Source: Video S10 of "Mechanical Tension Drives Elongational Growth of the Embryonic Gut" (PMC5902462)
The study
The authors dissect the gut from chicken embryos at day 8 of incubation (E8), remove the mesentery, and culture it for 48 h hanging in a tube of medium, with or without a small weight. A pin through the stomach holds the top and a steel pin piece attached to the far end of the hindgut pulls by gravity. They ask how mechanical tension affects the organ.

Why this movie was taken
To assess the motility of a cultured gut late in culture. The gut carries a 1 mg weight and is filmed in its tube in a 37 °C water bath. The legend says after 48 h of culture; the matching kymograph is labelled 30 h elsewhere, so the exact time is unsure. Single grayscale panel, no fluorescent marker described, gut shown lengthwise; regions are not labelled. The printed clock runs from 00:00 to 41:35 (min:sec), about 5 s per frame (the methods state 0.5 Hz). Scale bar 1 mm.

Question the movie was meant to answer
Does the gut's shape or brightness change over time at this stage of culture, and if so where and how?

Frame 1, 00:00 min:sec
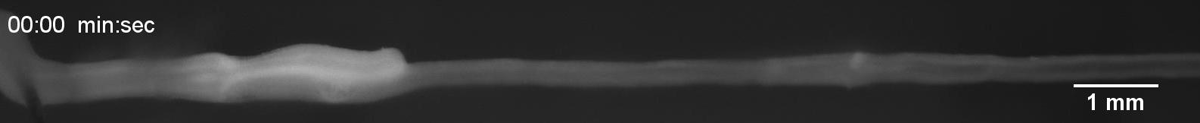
This is an embryonic chicken gut, a tube with an inner epithelium, surrounding mesenchyme and, by about E8, a young ring of circular smooth muscle. In fresh embryonic guts at this age, that muscle contracts spontaneously: calcium waves spread from cell to cell and produce travelling constrictions. This early motility is known to be myogenic; enteric neurons are still colonizing and maturing, and the longitudinal muscle layer comes later. Here the gut carries a 1 mg weight, about 10 µN of axial pull, so the movie tests whether the muscle still contracts rhythmically after a day or more of culture under tension.

The regions are unlabelled, but the thick segment ending in a blunt tip probably represents the caeca lying along the ileum, which would make the wider stretch toward the dark pin the hindgut. The small bump several millimetres along the slender midgut may then be the remnant of the yolk stalk.

The gut is drawn nearly straight, with continuous, well-defined walls and no obvious breakdown. The slender midgut has a fairly even calibre and no deep constriction ring, so no strong contraction is evident there at this instant. The brighter caecal region probably reflects thicker, more scattering tissue rather than activity. One frame cannot show whether the muscle is quiescent or between contractions.

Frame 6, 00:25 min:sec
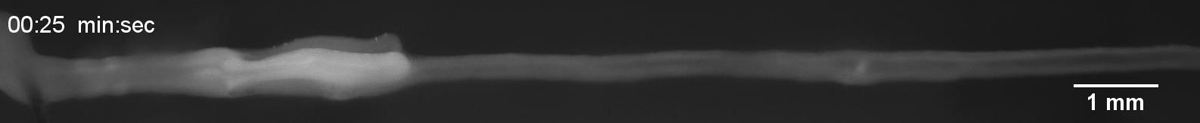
The hanging gut mainly turns about its long axis and partly back again. A dimmer lobe emerges behind the bright caecal tissue, is most exposed at 00:15–00:20, and is half covered by 00:25, while the presumed yolk-stalk remnant moves from the edge of the midgut onto its face. Two overlapping lobes fit paired caeca. Because the partner is much dimmer, the brightness of this region depends on orientation and lighting too, not only on tissue thickness as I suggested earlier.

The caeca, midgut bump and pin also shift together toward the mouth end by roughly 0.1 mm, then partly return. Muscle shortening upstream could pull the pin up, but swinging in the bath would look similar.

The hindgut gives the better hint of activity: a bright segment shortens from both ends, its borders converging at roughly 10–15 µm/s. This could be two contraction waves meeting, since myogenic waves in embryonic gut travel at comparable speeds, but rotation makes a single pass inconclusive.

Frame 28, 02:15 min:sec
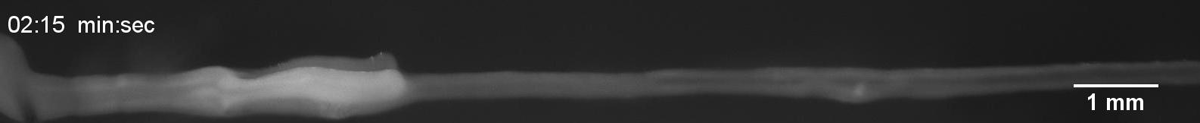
The young circular muscle appears to be contracting in the midgut. At 00:45 a pocket about 0.7 mm long, with a dark centre between brighter walls, lies midway between the caeca and presumed yolk-stalk remnant. By 01:00 it has shrunk to a small spot, and by 01:20 that stretch is even again. An open piece of lumen squeezed out by two converging contraction fronts would look like this, with borders moving at about 10–15 µm/s, as in the hindgut. Rotation can alter wall contrast, but explains so local a pocket less easily.

The gut keeps twisting: the yolk-stalk bump reaches one edge at 01:00 and is near the other by 02:15, so the changing caecal brightness mostly reflects orientation. Caeca and bump also drift about 0.1 mm toward the pin by 01:55, then largely return. I earlier suggested muscle shortening lifts the pin. If only circular muscle is present, contraction should instead narrow and lengthen the tube, although bobbing remains possible.

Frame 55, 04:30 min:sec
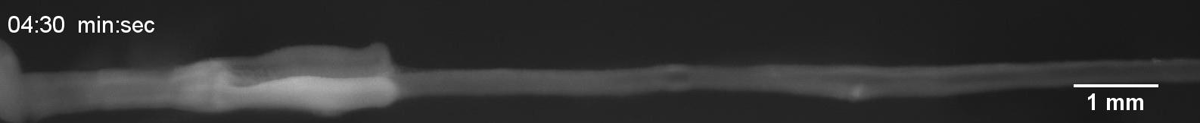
The circular muscle now works rhythmically, each region on its own cycle. In the hindgut, contracted bands travel from the pin side toward the caeca at roughly 15 µm/s, and the bright segment between them is squeezed to a thin line at about 02:15, 03:00 and 03:45. This cycle of roughly 45 s persists while the caeca hardly turn between 03:00 and 03:45, so rotation, which I earlier thought might explain it, now looks unlikely.

The midgut closes more slowly. A pocket about 1.4 mm from the yolk-stalk remnant, toward the caeca, is gone by 02:55; another, 2.0 mm from it, shortens from about 0.9 to 0.25 mm in the 20 s before 04:30, its borders advancing unequally at roughly 10–25 µm/s. Repeated closure from both ends within this stretch suggests that waves from two sides collide here, where refractory muscle would stop both. One source probably lies at the remnant: from about 02:00 contraction spreads away from it both ways, and again mouthward from 03:15, each time fading about 1 mm out while the lumen beyond stays open.

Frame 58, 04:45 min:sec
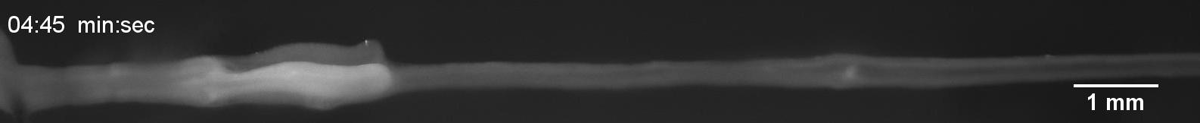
The midgut's circular muscle finishes squeezing this segment shut. The pocket between caeca and yolk-stalk remnant, about 0.25 mm long at 04:30, is gone by 04:35, so its two borders must have closed at about 25 µm/s each, the fast end of the earlier range. No distinct constriction then emerges on either side through 04:45. That fits two waves stopping where they meet, because each runs into muscle the other has just made refractory, although a shallow wave could pass unseen.

The hindgut's bright segment narrows to a thin line by about 04:40 and seems to widen slightly at 04:45, roughly continuing its 45 s rhythm and still out of step with the midgut.

The gut also twists, covering more of the dimmer caecum, while the caeca and yolk-stalk bump shift about 0.05–0.1 mm toward the pin. Circular squeezing that lengthens the tube could contribute, but bobbing and rotation remain equally likely.

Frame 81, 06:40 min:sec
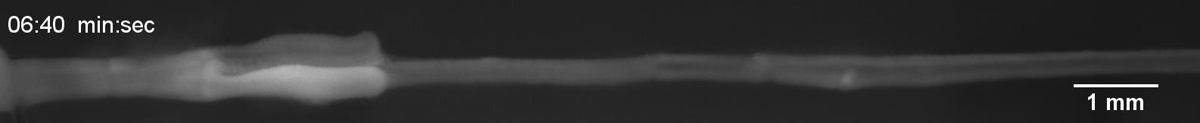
The midgut's circular muscle reopens and then contracts again, now clearly as travelling waves. After the closure at 04:35, the stretch between caeca and yolk-stalk remnant relaxes, and by 05:40 parallel walls mark an open segment more than 2 mm long. From about 05:00 contraction also spreads both ways from the remnant: its caecal-ward front runs from roughly 0.5 to 1.4 mm away at about 20 µm/s and shuts a small pocket there by 05:55, while its mouthward front fades within 1 mm.

The open segment's caecal-side border then advances toward the mouth end by roughly 1.3 mm in 60 s (about 20–25 µm/s), leaving even, apparently squeezed tissue behind. The opposite border barely moves, probably because the wave from the remnant has already been there and left that muscle contracted or refractory. By 06:40 an open pocket about 1.2 mm long remains.

At 06:20 the gut twists sharply and shifts about 0.1 mm, yet the border keeps its course, arguing against rotation as its cause. Hindgut bands keep passing toward the caeca, at about 05:00 and 05:40.

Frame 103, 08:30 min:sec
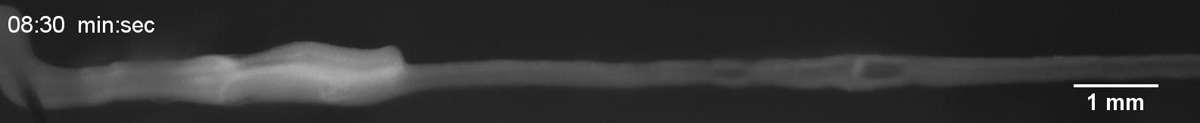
The midgut's circular muscle completes another squeeze, then repeats it sooner. The pocket left at 06:40 shrinks to about 0.4 mm by 07:00 and is gone by 07:15. The wall then relaxes, reopening a lumen by 07:55, which is squeezed back to about 0.4 mm by 08:30. That is a cycle of roughly 90 s, centred within about 0.2 mm of the same place. Both borders now converge at about 15–20 µm/s, so colliding waves fit best.

Mouthward of the remnant, lumen that had stayed largely open since about 02:00 now contracts too. A front coming from the mouth end is about 1.5 mm from the remnant at 07:15 and shuts the last pocket, roughly 0.5 mm away, by 07:45 (30–40 µm/s). By 08:00 a contracted band lies just caecal of the remnant and becomes one border of the midgut pocket, so this wave probably crosses the remnant. A second mouth-side front has the lumen beside the remnant compact again at 08:30, a local interval near 55 s.

The gut twists back and forth, but the midgut pocket looks alike at 07:00 and 08:30 despite opposite orientations. The hindgut's bands are faint here.

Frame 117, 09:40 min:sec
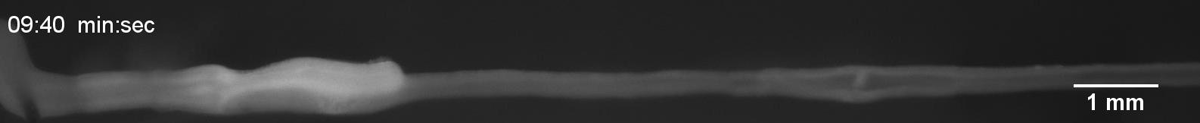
The midgut's circular muscle squeezes another pocket shut, but this time nearer the caeca. Between 08:30 and 08:40 the short pocket gives way to an open stretch about 1 mm long, extending toward the caeca. This shrinks to about 0.3 mm by 08:55 and is gone by 09:05, roughly 0.7 mm from the previous site. Its yolk-stalk-side border advances at about 35 µm/s, its caecal-side border at nearer 13 µm/s, so if two waves meet here, the first probably started earlier or travelled faster. The collision point is therefore less fixed than I said, and the 90 s cycle does not repeat neatly.

A separate pocket then opens nearer the remnant: at 09:15 it spans about 0.9–1.6 mm from it, and by 09:40 only about 0.3 mm is left. Its remnant-side border moves toward the caeca at about 13 µm/s. That front leaves the remnant's side just after the compact lumen there closes near 08:40, so the mouth-side wave has probably crossed again. The lumen beside the remnant is not compact again near 09:25, so the 55 s interval is not repeated. Hindgut bands pass toward the caeca at about 08:55 and 09:35.

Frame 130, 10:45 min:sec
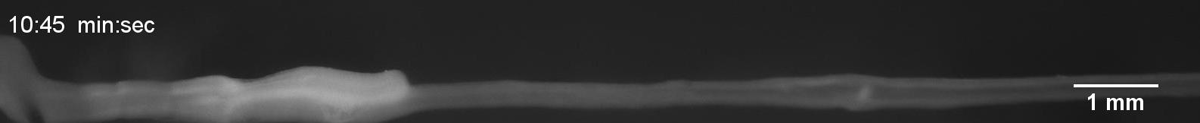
A contraction wave in the midgut's circular muscle now arrives from the mouth side and squeezes the lumen around the presumed yolk-stalk remnant. The mouth-side border of this open stretch moves steadily toward the remnant, by roughly 1 mm between 09:40 and 10:35 (about 20 µm/s), leaving narrower tissue behind. The caecal-side border hardly moves, so this is mainly one travelling front, with the muscle ahead of it probably still relaxed. By 10:45 that sharp border is gone and the mouth-side walls part again, suggesting relaxation behind the wave; whether it stopped at the remnant or is passing through is not yet visible. A sharp twist at 10:25 leaves its course unchanged. On the caecal side, the small pocket of 09:40 closes by about 09:55, and a new lumen opens nearer the caeca.

The hindgut repeats too: the bright segment's pin-side border moves about 0.5 mm toward the caeca by 10:10, is back near the pin by 10:25, then advances again at similar speed. That spacing, about 40 s, fits the earlier rhythm near 45 s: a train of bands heading for the caeca.

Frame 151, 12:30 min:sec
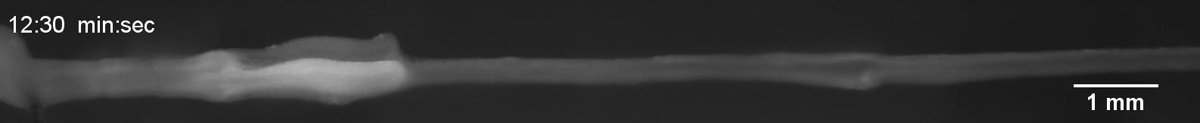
A contraction wave in the midgut's circular muscle crosses the presumed yolk-stalk remnant and meets a wave from the caecal side. The front that was beside the remnant at 10:40 is about 0.5 mm beyond it by 11:00 and 0.9 mm by 11:15, while lumen reopens beside the remnant behind it. The opposing border closes in from the caeca, so the pocket between them shrinks to a dot at 11:35 and is gone by 11:45, about 1.5 mm from the remnant. The wide remnant thus conducts, and the two waves apparently annihilate, as opposing waves do in fresh embryonic chicken gut [PMC5319669].

Meanwhile the next wave starts. At about 11:10 a contracted band appears within open lumen roughly 1.4 mm mouthward of the remnant and widens both ways; its remnant-side edge is nearly beside the remnant by 12:30 (about 15–20 µm/s). Two fronts leaving one narrow band are what a local pacemaker would produce. The muscle toward the caeca has relaxed again from 11:45.

The caeca twist one way until 11:40 and back by 12:10 without reversing either front. Hindgut bands continue toward the caeca, roughly 35–40 s apart.

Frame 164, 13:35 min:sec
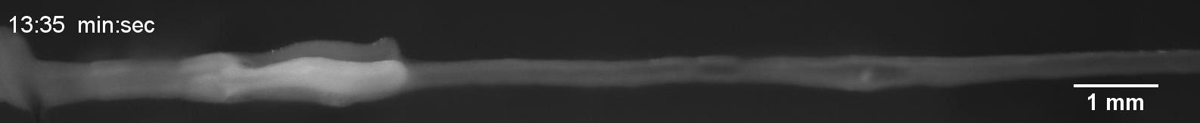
The midgut's circular muscle carries one wave across the presumed yolk-stalk remnant while another begins mouthward of it, so the lumen is split into pockets that are squeezed together. The wave that reached the remnant at 12:30 is a contracted band just caecal of it by 12:55, with parallel walls reopening behind, and its front is about 1.5 mm beyond by 13:35 (roughly 30 µm/s). It forms the remnant-side border of the pocket toward the caeca, whose other border advances from the caecal side; between them the pocket shrinks from about 1.5 mm at 13:15 to 0.5 mm at 13:35. Two waves are thus converging here again.

At about 13:05 a new contracted band appears roughly 1.3 mm mouthward of the remnant, close to where the last one started, and widens both ways. Its mouthward edge helps close the smallest pocket by about 13:30, and its other edge advances on the remnant at about 25 µm/s. A pacemaking zone there now looks likely, firing about 115 s after its previous wave.

The caeca twist sharply between 13:25 and 13:35 without reversing these fronts. A hindgut band passes toward the caeca at about 13:10.

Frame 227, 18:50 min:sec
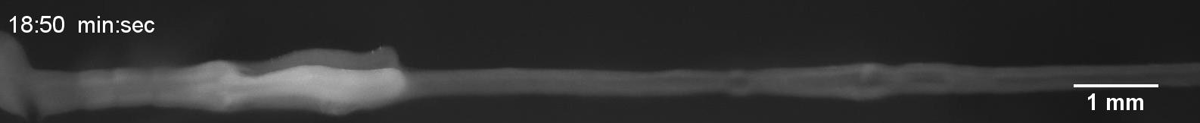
The midgut's circular muscle keeps cycling between relaxation and contraction for five more minutes, with no sign of fatigue. The pocket of 13:35 closes by 13:50; further pockets close at about 15:10 and 16:55, and one is down to 0.25 mm at 18:50. All lie 1.4–1.8 mm from the presumed yolk-stalk remnant and come 80–120 s apart. Each remnant-side front can be followed back across the remnant from the mouth side, as at 15:35–15:55 and 17:45–18:25. The opposing front comes from the caecal side, for example from 3.6 mm away at 17:00 to 1.7 mm at 18:40 (about 19 µm/s). Waves from two sides therefore do keep meeting here.

Starting sites vary. Contracted bands appear within open lumen and widen both ways about 2.1 mm caecal of the remnant near 14:35, and near 16:50 both 1.5 mm mouthward and 3.9 mm caecal of it. At 18:50 a narrow band lies only about 0.4 mm mouthward, so pacemaking is not fixed at one place.

The caeca and remnant swing back and forth but keep nearly the same spacing, so contractions leave no lasting length change. Hindgut bands still run toward the caeca, mostly 40–60 s apart.

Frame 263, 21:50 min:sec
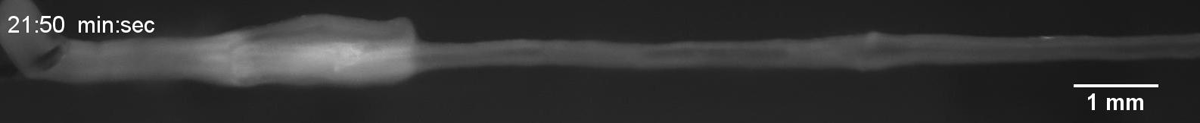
The midgut's circular muscle completes another collision, and waves now also run back toward the caeca. A front that started just mouthward of the presumed yolk-stalk remnant crosses it by about 19:15 and heads for the caeca at roughly 20 µm/s. At about 19:25 a contracted band appears 2.5 mm from the remnant, within the caecal side's lumen, and widens both ways. One of its fronts meets the crossing wave: the pocket between them is about 0.75 mm long at 19:50 and gone by 20:25, 1.5 mm from the remnant. The other travels toward the caeca and shuts a pocket 3.7 mm from the remnant by 20:20; another pocket, about 4.7 mm away, is squeezed out by 21:35. Pacemaking can therefore probably arise midway along this stretch.

Mouthward of the remnant a small pocket closes near 21:35, and a wave then crosses the remnant. By 21:50 an open stretch about 1.6 mm long is again separated from a second one nearer the caeca by even, contracted tissue.

By 21:50 the caeca, remnant and pin have shifted 0.15–0.25 mm mouthward together. Their spacing barely changes, so shortening further toward the mouth or swinging could explain it, rather than contraction between them.

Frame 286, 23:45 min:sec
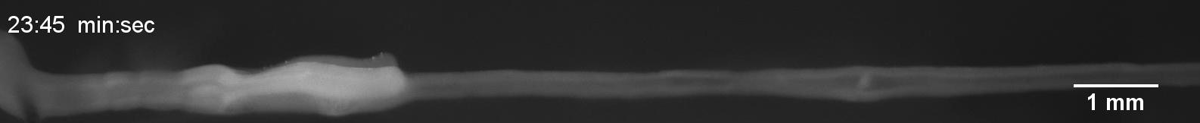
The midgut's circular muscle runs one full contraction cycle and most of another. The open stretch of 21:50 shrinks to about 0.35 mm by 22:30, reopens to about 1.6 mm by 23:05, and is down to about 0.8 mm at 23:45. Its closing site stays about 2 mm from the presumed yolk-stalk remnant, and the long phases lie roughly 75 s apart, close to the earlier 90 s.

The remnant-side border does most of the moving, at about 40 µm/s and then 10 in the first squeeze and about 15 in the second. In the second it is the front of a wave that starts just mouthward of the remnant near 22:30 and crosses it by about 22:50; the remnant's lumen then spreads toward the caeca behind the contracted band, as muscle relaxes once the wave passes.

Another contracted band, about 2 mm mouthward of the caecal tip, widens both ways: its caecal-side edge retreats toward the caeca at 15–20 µm/s. A pacemaking zone there is likely.

The mouthward shift reverses by 22:10, so it was not lasting shortening.

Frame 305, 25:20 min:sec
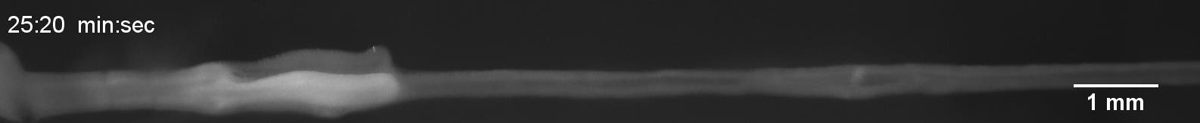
Another contraction wave in the midgut's circular muscle passes right through the presumed yolk-stalk remnant, as in earlier cycles. The mouth-side border of the remnant's lumen closes in on it by 24:15, is beside it at 24:30, and lies about 0.7 mm beyond it, toward the caeca, by 24:50. It advances roughly another 0.6 mm by 25:20, at about 20–30 µm/s overall, slower at the end. By then lumen has reopened beside the remnant, so the muscle relaxes behind the wave.

Nearer the caeca, the earlier pocket shrinks from about 0.8 to 0.3 mm by 24:30, mainly from its remnant side at about 10 µm/s, and is gone by 24:50, about two minutes after its last small phase. The cycle thus varies more than my 75–90 s suggested. Walls then part on both sides of that site, probably giving the new wave relaxed muscle to enter.

The roughly 0.15 mm mouthward shift at 24:50 reverses within 15 s, fitting a bob or brief upstream shortening.

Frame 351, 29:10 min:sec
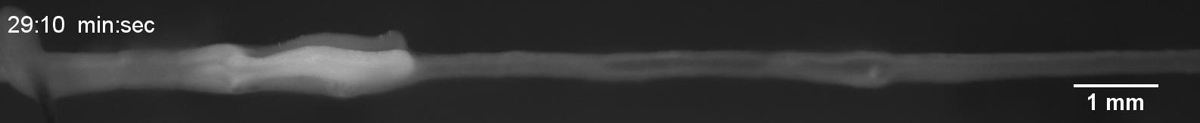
The midgut's circular muscle runs through two closely similar contraction sequences about 115 s apart, still with no sign of fatigue. The wave that crossed the presumed yolk-stalk remnant first continues toward the caeca, its front moving from about 1.3 to 2.1 mm beyond the remnant by 26:35 (about 10 µm/s), while the lumen reopens behind it.

Two new waves then converge. One crosses the remnant near 26:20 and reaches 1.9 mm beyond it by 27:45 (about 20 µm/s). The other comes from the caecal side: that border of the lumen lies about 1 mm from the caecal tip at 26:35 and 2.1 mm at 27:15 (roughly 25 µm/s). The pocket between them, about 1.9 mm long at 27:15, is gone by about 27:50, close to the usual site.

Both then repeat. From 28:30 to 29:10 the caecal-side border advances from about 1.2 to 2.2 mm from the tip, while a contracted band only about 0.3 mm long leaves the remnant's side near 28:30 and is 1 mm from it by 29:10 (about 15 µm/s), with lumen reopening behind. Whether the caecal-side waves start near the caeca or come through from the hindgut is not visible.

The roughly 0.1 mm mouthward shift at 29:10 barely changes the caeca-remnant spacing.

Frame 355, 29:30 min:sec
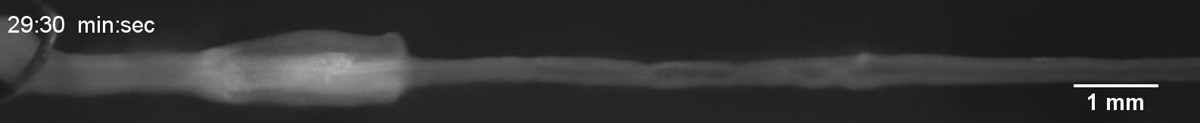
A contraction ring in the midgut's circular muscle keeps travelling from the presumed yolk-stalk remnant toward the caeca. Its leading edge moves from about 1.2 to 1.5 mm from the remnant in 20 s, near 15–20 µm/s, the pace it has held since it left the remnant. Its trailing edge stays at about 0.85 mm, so the contracted band lengthens from roughly 0.35 to 0.65 mm as relaxation lags behind. A second wave now reaches the remnant from the mouth side and closes the lumen beside it by 29:30, trapping a small pocket against the muscle the first ring has just contracted.

The caecal-side wave continues at about 35 µm/s, faster than before, and with the ring it halves the larger pocket from about 2.0 to 0.9 mm. The pocket is now centred about 2 mm from the remnant, matching the earlier closing site, which again suggests that waves meet there.

The gut twists substantially, but the borders keep steady courses. The mouthward shift at 29:10 reverses, again without a clear change in caeca-remnant spacing.

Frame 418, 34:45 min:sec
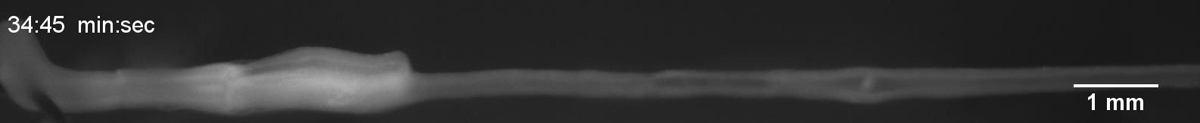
The midgut's circular muscle keeps cycling, with waves from both sides meeting between the caeca and the presumed yolk-stalk remnant. Pockets close at about 29:55, 31:35 and 33:35, roughly 2.0, 1.4 and 2.2 mm from the remnant, so cycles last about 100 and 120 s.

The second is the clearest. A contracted ring only about 0.3 mm long appears about 3 mm from the remnant near 30:00, with open lumen on both sides. It travels mouthward at about 18 µm/s, to 1.9 mm by 31:05 and 1.5 mm by 31:25, and the lumen reopens behind it. A wave from the mouth side crosses the remnant near 30:50, and the two squeeze the last pocket shut by 31:35. A pocket nearer the caeca, about 4 mm from the remnant, closes by 30:55, as if the same start also sent a wave that way.

The third is closed mostly by the caecal-side front: the sharp pocket is about 1 mm long at 33:00, 0.35 mm at 33:20 and gone by 33:35. Lumen then spreads toward the caeca from the remnant side as muscle relaxes, another wave crosses the remnant, and by 34:45 a 1.4 mm pocket is separate again.

Pockets appear with the caeca turned either way, and caeca-remnant spacing holds, so neither rotation nor lasting length change explains them.

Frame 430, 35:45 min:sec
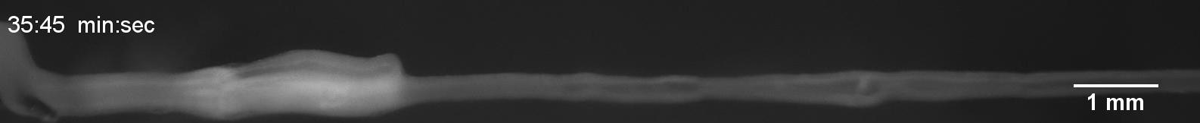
A contraction band in the midgut's circular muscle now travels toward the caeca, with the muscle relaxing behind it. The band's leading edge lies about 1.1 mm from the presumed yolk-stalk remnant at 34:45 and about 1.9–2.0 mm by 35:45, a steady 15 µm/s. The remnant's lumen reopens more slowly than the front advances, so the closed stretch lengthens from about 0.6 mm to nearly 1 mm. Relaxation thus trails the front by roughly a minute.

On the caecal side, parallel walls part by 35:25, making the pocket about 2.2 mm long. A sharp twist then may exaggerate that opening. Its caecal border next advances about 0.5 mm in 20 s (roughly 25 µm/s), leaving a 1.5 mm pocket. Two fronts are thus converging again, one that crossed the remnant and one from the caecal side, but they have not yet met.

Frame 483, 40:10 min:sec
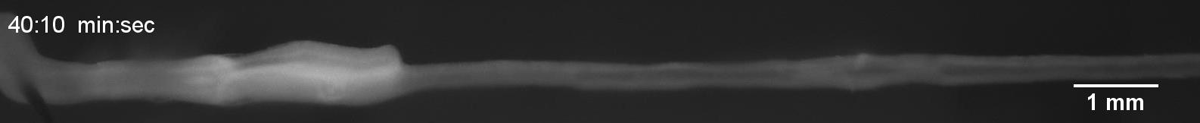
The midgut's circular muscle keeps contracting after 40 minutes, and its waves meet at more than one site. The band heading for the caeca meets the opposing front about 2.2 mm from the presumed yolk-stalk remnant near 36:05. Another pocket, only 0.9 mm from the remnant, closes by 36:25, between a mouthward-moving front and a wave just crossing the remnant. The next wave crosses near 36:45 and moves slowly toward the caeca, reaching 2 mm by 38:40 (about 12 µm/s). It meets the caecal-side front 2.4 mm from the remnant by about 39:00, nearly three minutes after the collision at 36:05, so the cycle is less regular than I suggested.

Mouthward of the remnant, pockets close about 1.1 mm away near 36:15, 37:20 and 38:50, so waves also meet there. Contraction now seems to start closer in, about 0.3–0.5 mm mouthward of the remnant, near 35:40, 36:30 and again 39:40, when it spreads both ways.

The caeca face nearly the same way from 37:15 to 38:40, so rotation does not explain these pockets. Caeca-remnant spacing still holds, and hindgut bands still run toward the caeca.

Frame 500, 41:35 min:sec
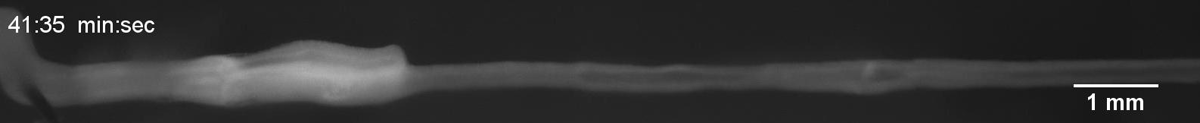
The midgut's circular muscle completes another collision-like squeeze and starts the next, still vigorous as the movie ends. The lumen between the caeca and presumed yolk-stalk remnant shrinks from about 2 mm at 40:25 to 0.3 mm at 41:05, its caecal-side border advancing at roughly 25 µm/s and the other at 15–20, converging near the usual site, about 1.9 mm from the remnant.

Simultaneously, the mouthward lumen's border retreats from the remnant by about 1.1 mm in 55 s (20 µm/s). The contraction that started beside the remnant at 39:40 thus keeps widening both ways, and a small lumen reopens there by 41:20, as waves leave that spot and the muscle relaxes behind them. A pacemaking zone therefore probably lies within half a millimetre of the remnant in this cycle, as it seemed to near 05:00.

The muscle nearer the caeca has relaxed by 41:05, and another front crosses it at about 20 µm/s, regaining its 40:10 position by 41:35, an 85 s cycle. Modest twisting does not alter these courses.

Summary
The gut's young circular muscle squeezes the tube in slow travelling waves. In embryonic chicken gut such waves need calcium but persist when nerves are blocked [PMC5319669]. Relaxed midgut shows parallel walls around an open lumen; contracted stretches look even and are slightly narrower. Between the caeca and the presumed yolk-stalk remnant, fronts moving mostly at 10–40 µm/s repeatedly trapped and closed pockets of lumen, at about 01:05, 02:55, 04:35, 07:15, 08:45, 11:40, 13:50, 15:10, 16:55, 18:55, 20:25, 22:45, 24:50, 27:50, 29:55, 31:35, 33:35, 36:05, 39:00 and 41:15. Most intervals were 80–180 s. One front came from the caecal side. The other usually started within about 1.5 mm of the remnant, from about 07:45 mostly on its mouth side, and then crossed it, with lumen reopening behind. Hindgut bands ran toward the caeca at about 15 µm/s for most of the movie, typically 40–65 s apart. Midgut width swings of about 8–9% did not decline, and caeca–remnant spacing stayed near 5.5 mm. The gut also twisted and shifted along its axis, possibly passively.

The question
Yes: local shape and brightness change repeatedly at this stage of culture, most clearly in the midgut between caeca and remnant, around the remnant, and as faint bands in the hindgut. The even midgut of 00:00 contrasts with open stretches at 06:40, 29:10 and 41:35 and separate pockets at 13:35. Steady fronts that keep their course through twists (06:20, 10:25, 13:25–13:35) show that rotation alone cannot explain this. Changing caecal brightness, however, mostly reflects orientation. Without an unweighted gut the movie cannot show what tension does, and the culture age remains uncertain.

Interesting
First, opposing waves usually meet 1.4–2.5 mm caecal of the remnant and stop, probably in refractory muscle. Confidence is fairly high that they meet, moderate on why they stop. In fresh E6–E8 guts they annihilate near the umbilicus [PMC5319669], and in the companion movie of a weighted gut after 1 h waves run to the remnant from both sides, so the meeting zone may have shifted with age or culture. Calcium imaging, or cutting the gut on one side, would test this.

Second, waves start at several places: near the remnant (05:00, 39:40), 1.3–1.5 mm mouthward of it (11:10, 13:05, 16:50), and 2–4 mm caecal of it (14:35, 16:50, 19:25). Pacemaking may therefore be shared and shifting, much as scattered sites appear along the midgut at E9 [PMC5319669]. Confidence is moderate. Mapping calcium, then blocking gap junctions or nerves (tetrodotoxin), would show whether muscle alone sets the sites.

Third, the hindgut cycles roughly twice as fast as the midgut, so not every hindgut wave can pass through one for one. Whether the caecal-side midgut waves start locally or are those that got through is hidden by the caeca. Isolating the segments and recording each, with fixed orientation, would test it.

